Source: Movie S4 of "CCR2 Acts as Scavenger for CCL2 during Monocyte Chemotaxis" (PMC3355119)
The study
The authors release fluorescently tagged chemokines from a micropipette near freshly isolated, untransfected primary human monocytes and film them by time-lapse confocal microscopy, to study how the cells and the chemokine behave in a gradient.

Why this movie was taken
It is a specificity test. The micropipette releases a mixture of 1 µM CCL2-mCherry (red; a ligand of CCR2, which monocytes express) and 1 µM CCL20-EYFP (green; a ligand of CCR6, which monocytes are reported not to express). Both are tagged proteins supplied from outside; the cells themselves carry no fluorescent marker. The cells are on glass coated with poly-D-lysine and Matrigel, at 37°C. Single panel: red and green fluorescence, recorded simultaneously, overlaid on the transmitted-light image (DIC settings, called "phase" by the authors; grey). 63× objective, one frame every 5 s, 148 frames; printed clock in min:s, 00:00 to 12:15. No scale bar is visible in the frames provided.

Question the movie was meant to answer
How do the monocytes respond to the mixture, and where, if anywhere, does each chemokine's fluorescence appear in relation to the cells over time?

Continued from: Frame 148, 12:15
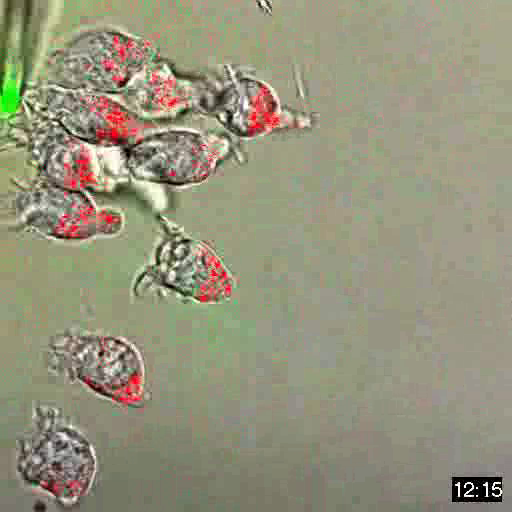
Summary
Monocytes sense a CCL2 gradient, probably through CCR2, assemble actin in front and contract behind while capturing chemokine. At 00:00 five round cells carried no detectable chemokine. The plume appeared at 00:25, with a faint CCL2-mCherry rim on the central cell; ruffles rose by 00:30–00:35, at first poorly oriented, and CCL2 patches followed by 02:00. By 03:35–05:10 the cells were polarized, crawling toward the pipette from different sides with CCL2 behind. Drifting bystanders moved outward instead, ruling out flow as the driver of convergence.

The leading cell's spikes reached the pipette mouth at about 06:00. The plume then faded over the next minute, and the middle monocytes stalled and lost their fronts by 07:25. That cell was expelled during the 07:30 scan and the plume returned at 07:35. Within 5–10 s cells extended veils in mixed directions, then regained source-facing polarity and began advancing by about 08:15. As the pipette retreated they followed, converging from opposite sides (09:40) and crowding against one another. Some cells rounded or lost traction temporarily, and newcomers joined until the end. CCL2 persisted as many spots, mostly rearward, while CCL20-EYFP stayed mainly in the pipette, plume and patches stuck to the substrate.

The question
The monocytes polarize, migrate toward the source and selectively accumulate CCL2-mCherry, first at the rim and then as mostly rearward spots. CCL20-EYFP forms no comparable spots on them, even beside the tip. The one exception is a round compartment in the cell pressed on the pipette mouth (06:45–07:25), which held both fluorescences and probably reflects trapped mixture or plume light. The movie answers the localization question clearly at the level of visible signal: 05:10, 08:15, 10:30 and 12:15 show it best, against the 00:00 baseline. It answers mechanism only partly. Alone it does not prove CCR2 dependence, although a companion movie with a CCR2 antagonist shows cells without CCL2 signal or net migration. A mixture alone cannot assign migration to CCL2. The overlay cannot fully separate internal from surface spots, and acid could hide internalized EYFP, though not surface CCL20.

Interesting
1. CCL2 cargo gathers opposite the leading front and spreads from some compact loads when polarity collapses (07:15–07:45). Rear sorting may depend on polarity, with moderate confidence, because focus and magnification also changed. In a companion movie, pertussis toxin-treated cells gather CCL2 spots without migrating or packing them into one rear, which fits. Track endosomes and a membrane marker in three dimensions while inhibiting myosin II or microtubules.

2. Monocytes lose polarity as the plume weakens and restart protrusion within 5–10 s of its return, as fast as at first exposure, before sharing an axis. Actin activation may precede directional alignment. The timing is fairly secure; the cause is less so, since flow may also have changed and one cell had begun protruding just before. Cells also round up in a companion movie when the pipette is removed. Pulse CCL2 at constant flow with an actin or PI3K-activity reporter.

3. Cells bunch front to rear, and late arrivals keep joining (10:30–12:15). They might relay secondary signals such as leukotriene B4, or reshape the gradient by consuming CCL2. Confidence is low, since a shared source could align them anyway. Compare sparse and dense cells, block leukotriene receptors, and measure CCL2 around them.

